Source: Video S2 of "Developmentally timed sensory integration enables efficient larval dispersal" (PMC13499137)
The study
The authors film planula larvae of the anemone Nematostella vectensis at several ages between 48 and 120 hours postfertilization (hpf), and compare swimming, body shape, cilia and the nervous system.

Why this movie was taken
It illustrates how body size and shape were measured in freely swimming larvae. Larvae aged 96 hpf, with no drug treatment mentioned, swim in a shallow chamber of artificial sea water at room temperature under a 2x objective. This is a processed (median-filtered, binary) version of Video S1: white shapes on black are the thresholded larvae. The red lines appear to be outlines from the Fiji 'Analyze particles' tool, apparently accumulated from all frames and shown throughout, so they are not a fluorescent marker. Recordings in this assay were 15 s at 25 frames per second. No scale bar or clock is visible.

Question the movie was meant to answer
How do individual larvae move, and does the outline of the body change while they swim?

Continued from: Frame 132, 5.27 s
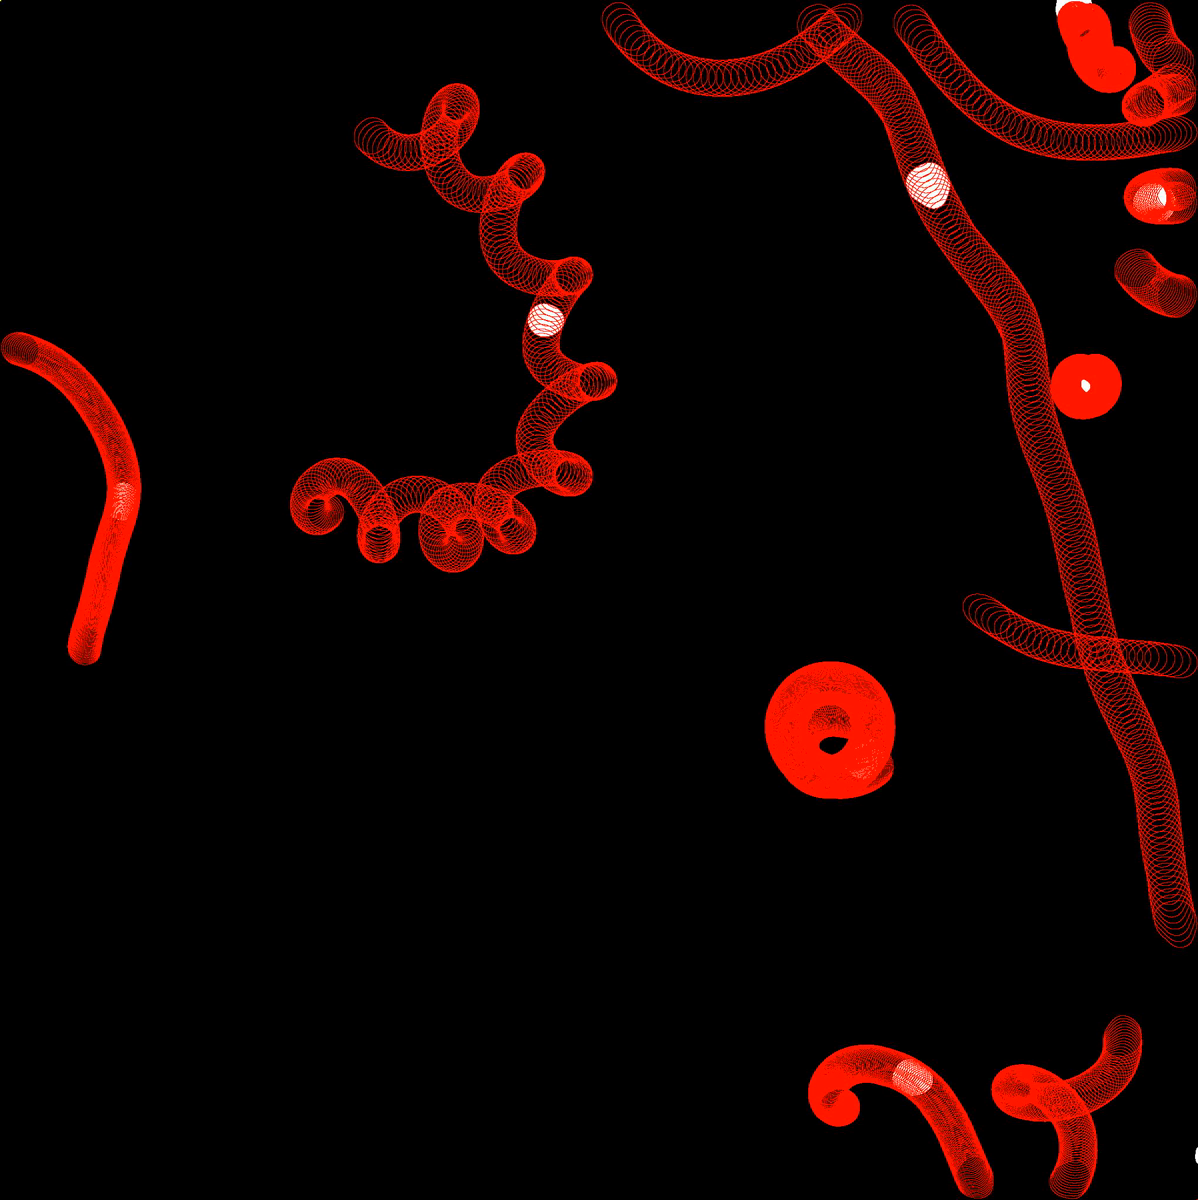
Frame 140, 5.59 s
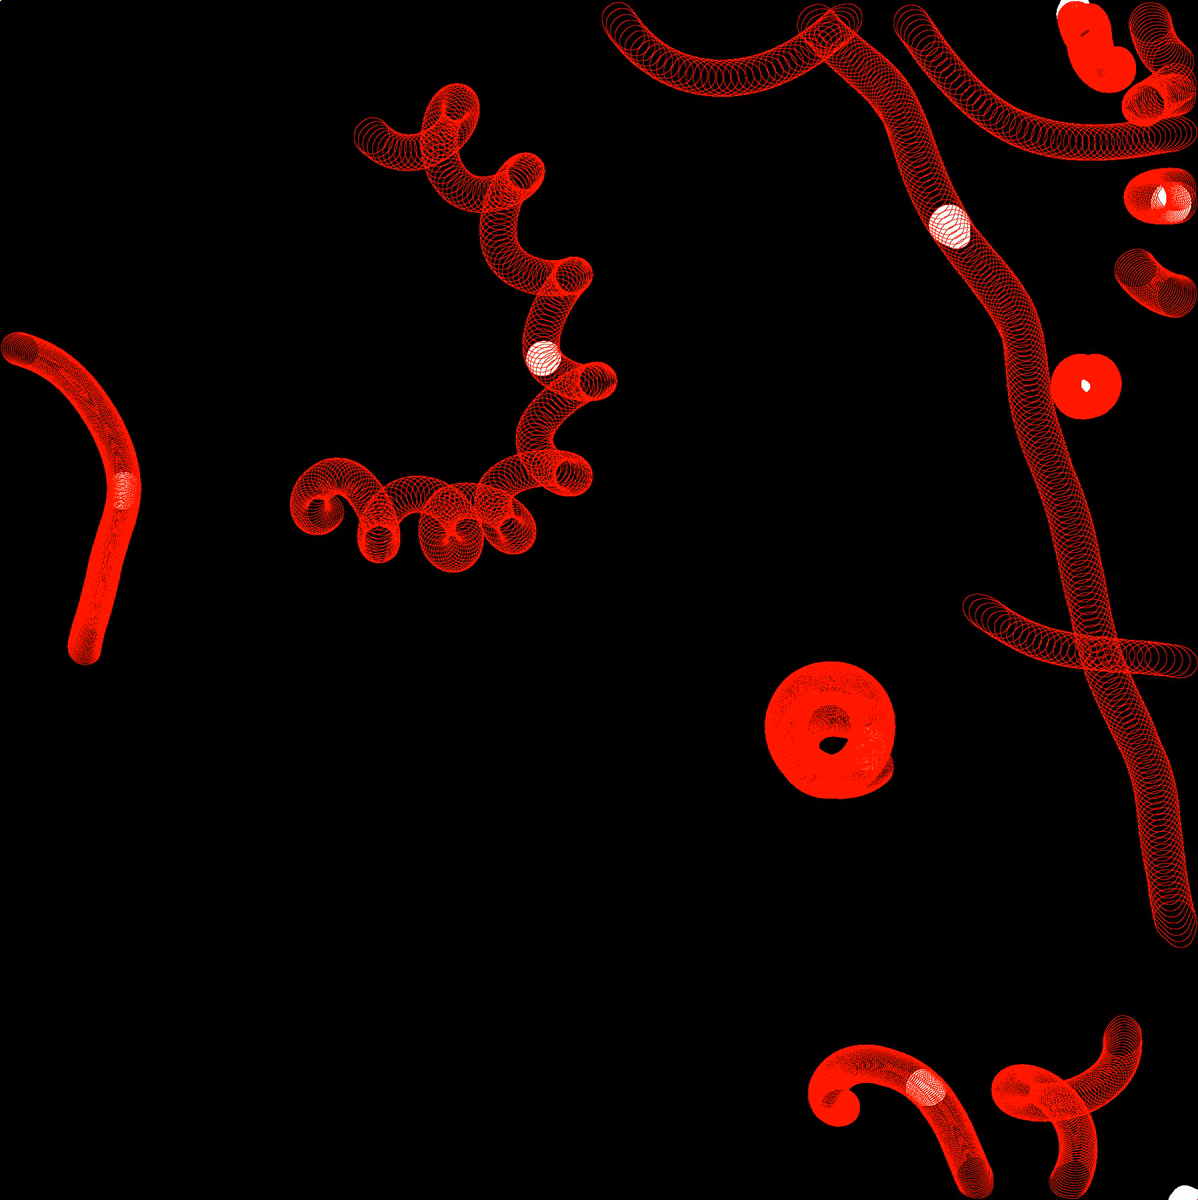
The entrant and the looping swimmer are both under steady propulsion, so their different paths come from steering more than from thrust. In 0.32 s each covers a little over one of its own body widths at an even pace, as continuous ciliary beating would produce. The looping swimmer passes smoothly through the side of its loop, its heading swinging by some 30-40° toward the next apex, while its outline stays nearly round. The entrant turns less, veering gently into the next bend of a shallow, weaving track, and keeps its slightly oval outline. That weave could be a helix too, with a smaller radius for its pitch, probably because thrust or body form is more symmetric; I cannot see spin here to confirm it. Neither course change needs visible contraction.

The lower-right larva advances only about half a width and the far-left one about a third, both without stopping. A larva near the right edge shifts within its short, compact path, so it is not immobile, but overlapping outlines hide its shape.

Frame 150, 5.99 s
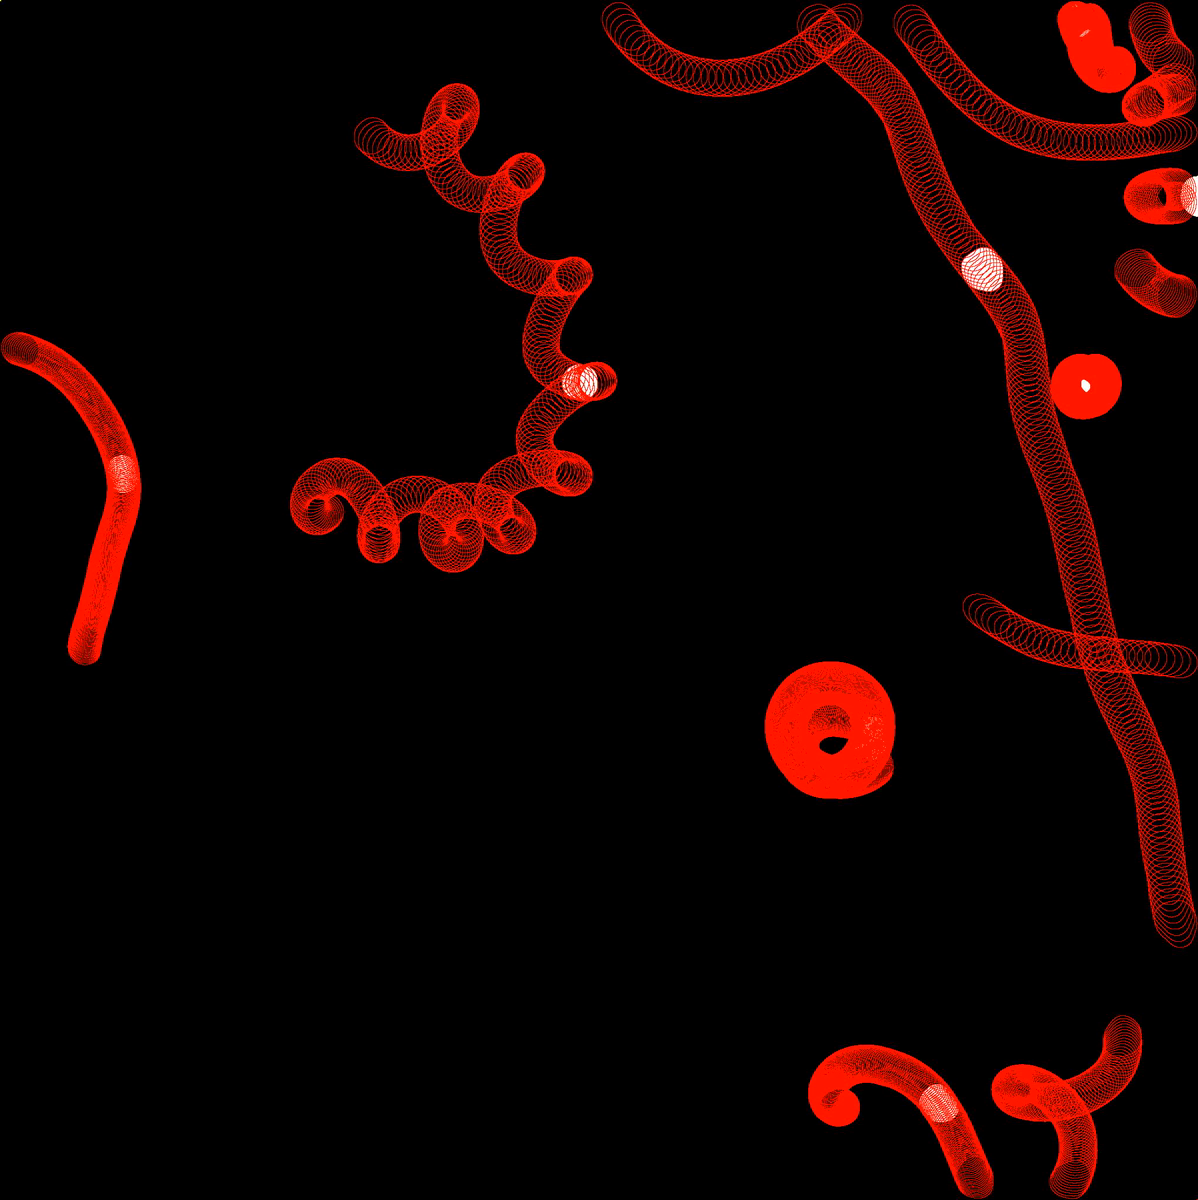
The looping swimmer's turning cycle continues: it is entering its fourth apex about 1.4 s after it hung in the third, roughly in line with its 1.7 s period. It covers about 1.2 body widths while its heading swings by roughly 40°, from obliquely down its track to almost sideways. Its outline has already gone from slightly flattened along the path to almost circular before any stall, so body orientation changes first. This order fits a larva tipping toward the viewing axis on a helix better than a turn started by a halt, though contraction could also reshape the outline.

The far-left larva is speeding up. It covers half a width in 0.4 s, about one and a half times its pace of the first five seconds, just as its straight course starts to curve. Its outline keeps the same proportions, so stronger net thrust or less drag near a surface is more likely than a change of body shape.

The entrant covers about 1.3 of its own widths, on a nearly straight stretch between bends and without clear shortening, and the lower-right larva glides about half a width. The compact-path larva at the right edge moves outward by half a width and is now cut off by the border, so its narrower silhouette is not contraction.

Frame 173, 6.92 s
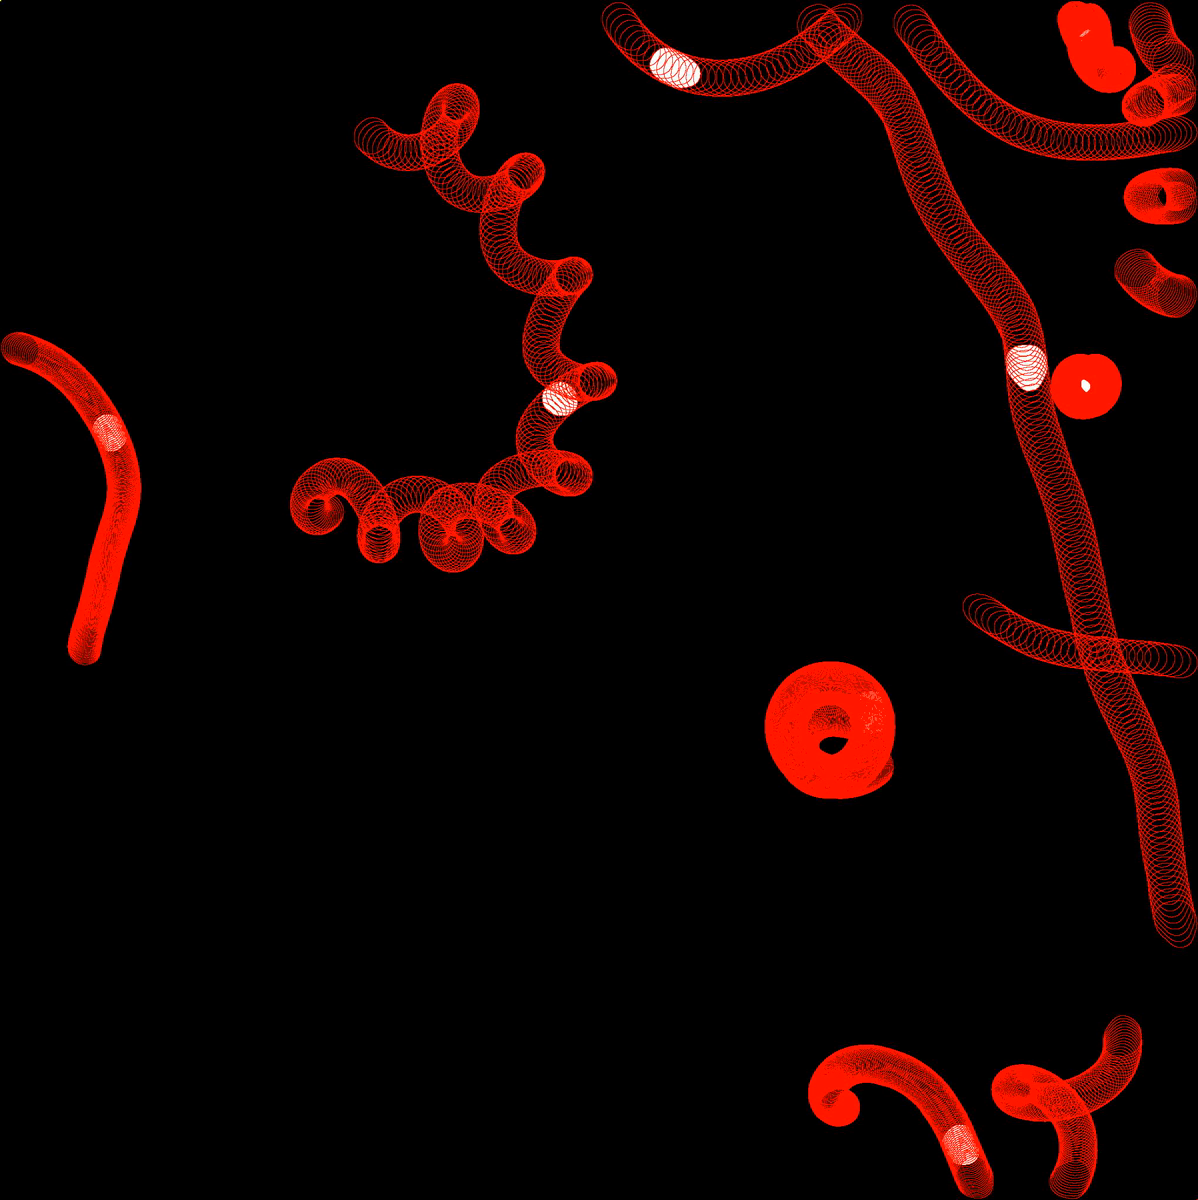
The looping swimmer does stall in its fourth apex, but only after its heading has begun to rotate. It edges outward by under half a body width, holds almost in place from about 6.15 to 6.60 s, then backs out at increasing speed. Its outline is about 10% larger in area at the stall than on the travelling leg just after, and rounder, as at earlier apices. If constant ciliary thrust had carried it along the viewing axis, it would have covered roughly one and a half widths in depth, which this shallow chamber may or may not allow. Contact with floor or ceiling, or a contraction tied to the cycle, remains possible.

A newly arrived larva at the upper border is clearly elongated, about 1.5 times longer than wide, and glides lengthwise roughly one and a half times faster than the earlier entrant, which is at a slow point of its own weave. Stronger net thrust, lower drag or a flatter course could explain this; one animal cannot show that elongation causes speed.

The far-left larva is no longer slow: it holds about 1.4 widths per second, well over its opening pace, as it curves. The lower-right larva glides at a similar pace, and the near-stationary one creeps on.

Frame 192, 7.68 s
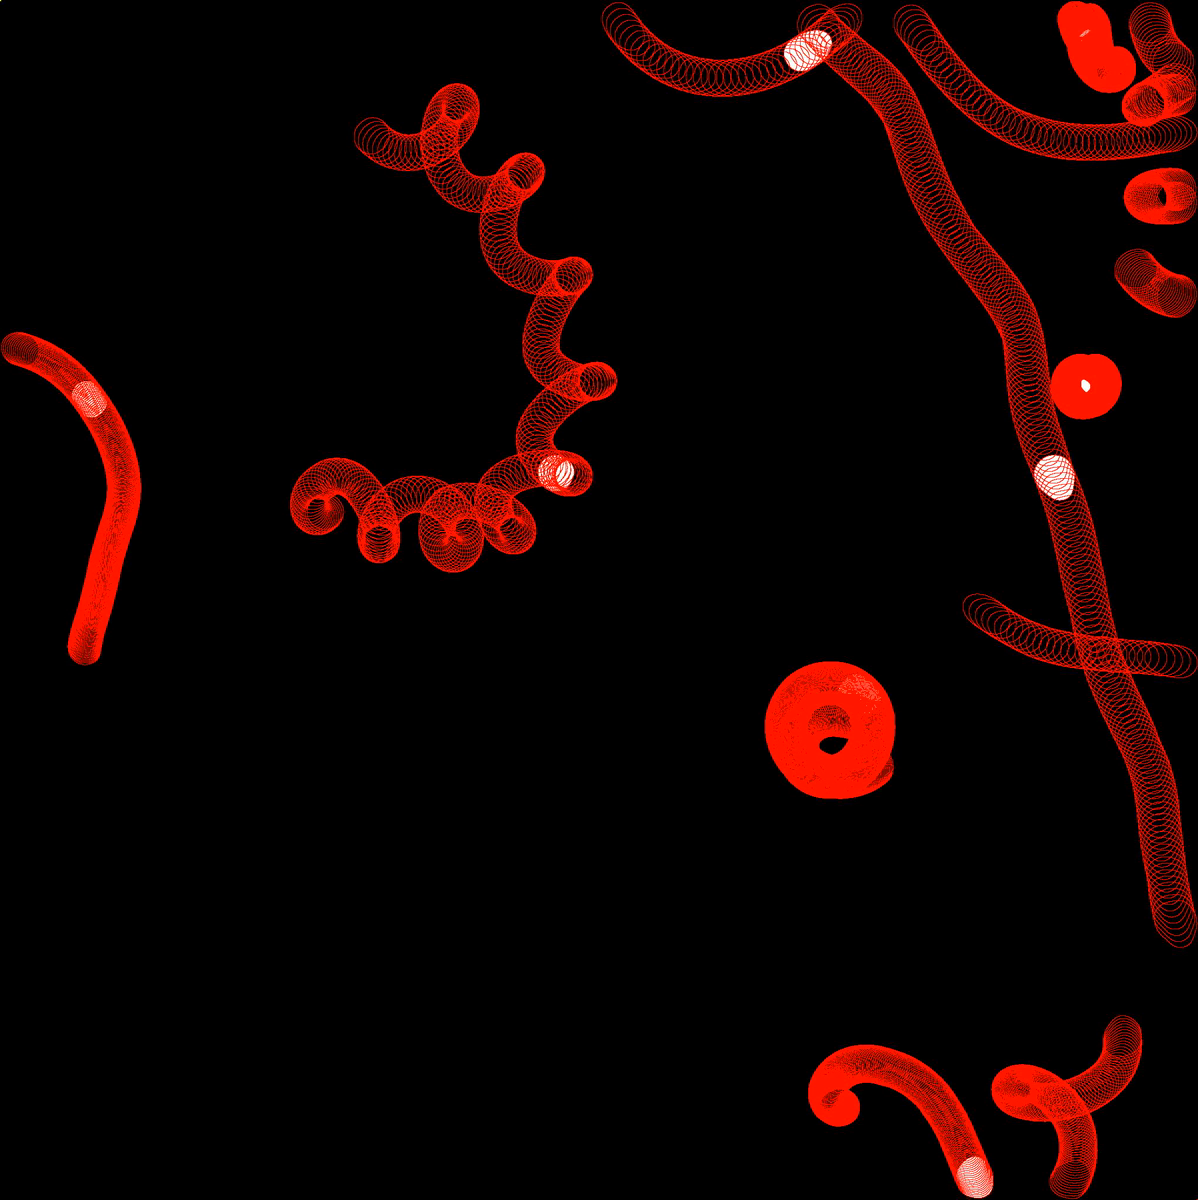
The elongated larva is steering without visibly bending its body. Over 0.76 s it rounds a broad arc, its heading swinging by roughly 55-60°. Its long axis turns with the heading and the silhouette stays clearly longer than wide. Sustained asymmetry in ciliary thrust or body form would produce such an arc. Toward the end its outline shortens slightly at unchanged width and its travel slows, as tipping out of the viewing plane would produce. Its speed lead falls to about a fifth, mainly because the earlier entrant has sped up from about 2.7 to 3.7 widths per second.

That entrant passes within about half a body width of the near-stationary larva, closest near 7.2 s, while still accelerating and without recoiling or shortening. The near-stationary larva keeps its shape too, but its creep rises briefly from about 0.15 to 0.25 width per second, perhaps because the passing larva's ciliary flow pushes it. Such proximity therefore triggers no visible avoidance.

The looping swimmer swings its heading by more than 90° and enters its fifth apex on schedule, rounding before it stalls. The circling larva creeps half a width along its ring, while the far-left and lower-right larvae each glide about one width.

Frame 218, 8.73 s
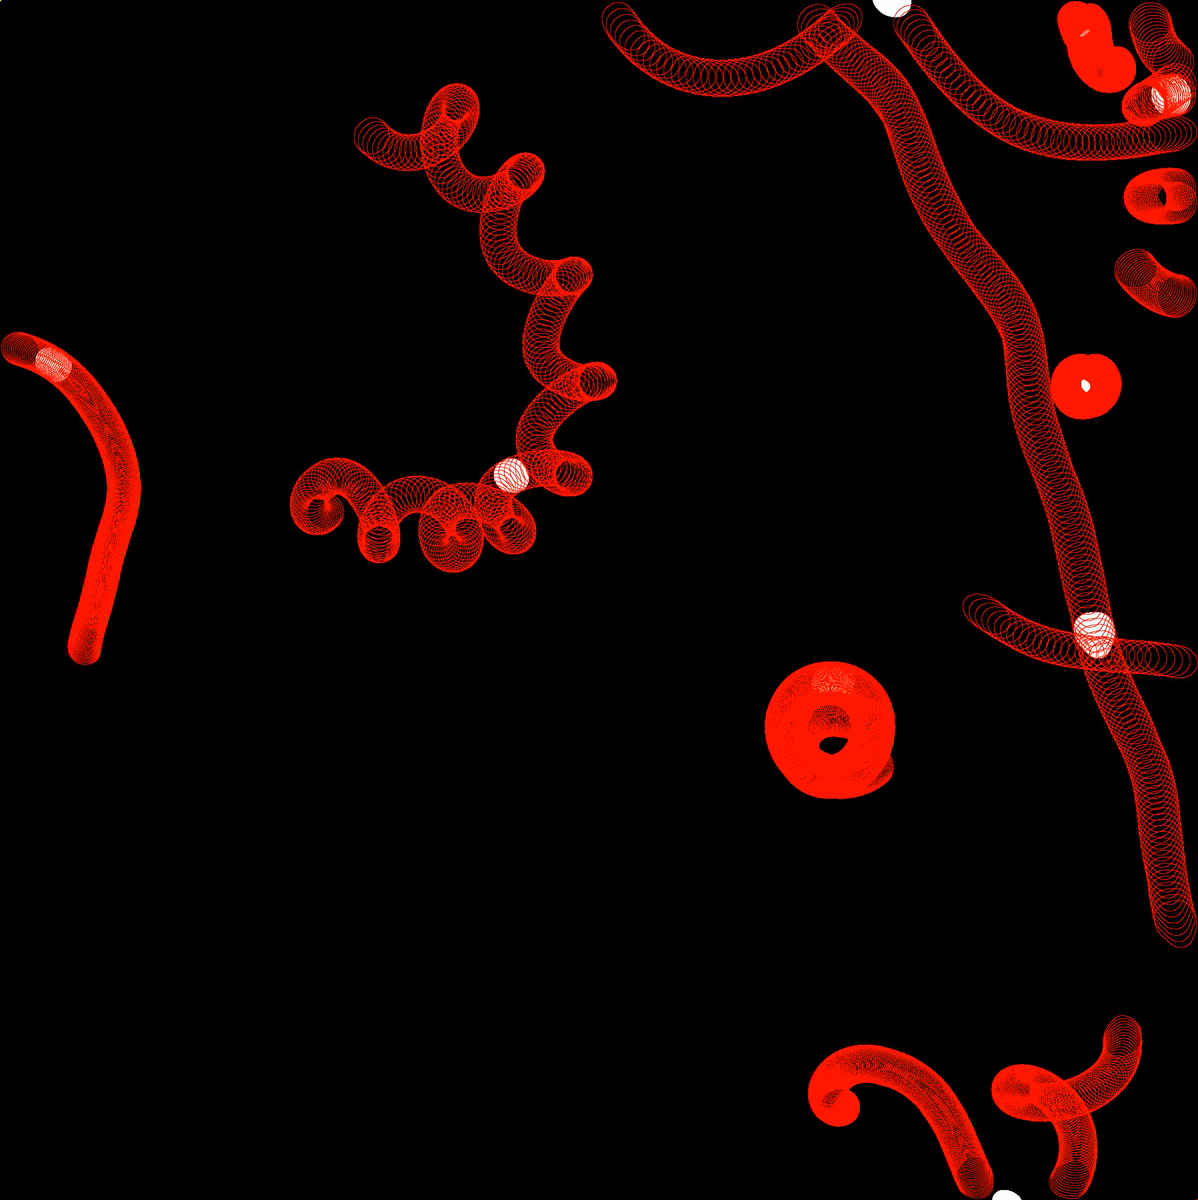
The looping swimmer completes its fifth stall and reversal on schedule, so its turning rhythm has persisted for several cycles. It edges outward slightly, holds almost in place from about 7.84 to 8.20 s, then backs out at increasing speed. This stall comes about 1.7 s after the last. In the unprocessed recording it is again largest and roundest while held, then flattens along its path, so the outline cycle keeps pace with the turning cycle. Steady thrust on a helix that tips a squat body fits both; brief shortening toward the viewer cannot be excluded.

The earlier entrant covers about four of its own widths in this stretch at a remarkably even pace, with only a shallow veer. Its outline varies by several per cent, its front end tapering more and then less, as roll of an uneven body could produce.

The elongated larva grows about a tenth shorter at constant width while still wholly inside the field, and slows as it does, so tipping out of the viewing plane precedes its cropping by the upper border. The lower-right larva slides partly beyond the lower border, still in view. Another larva enters from the right. The far-left glider keeps its faster pace, the circling larva moves slowly, and the near-stationary one creeps on.

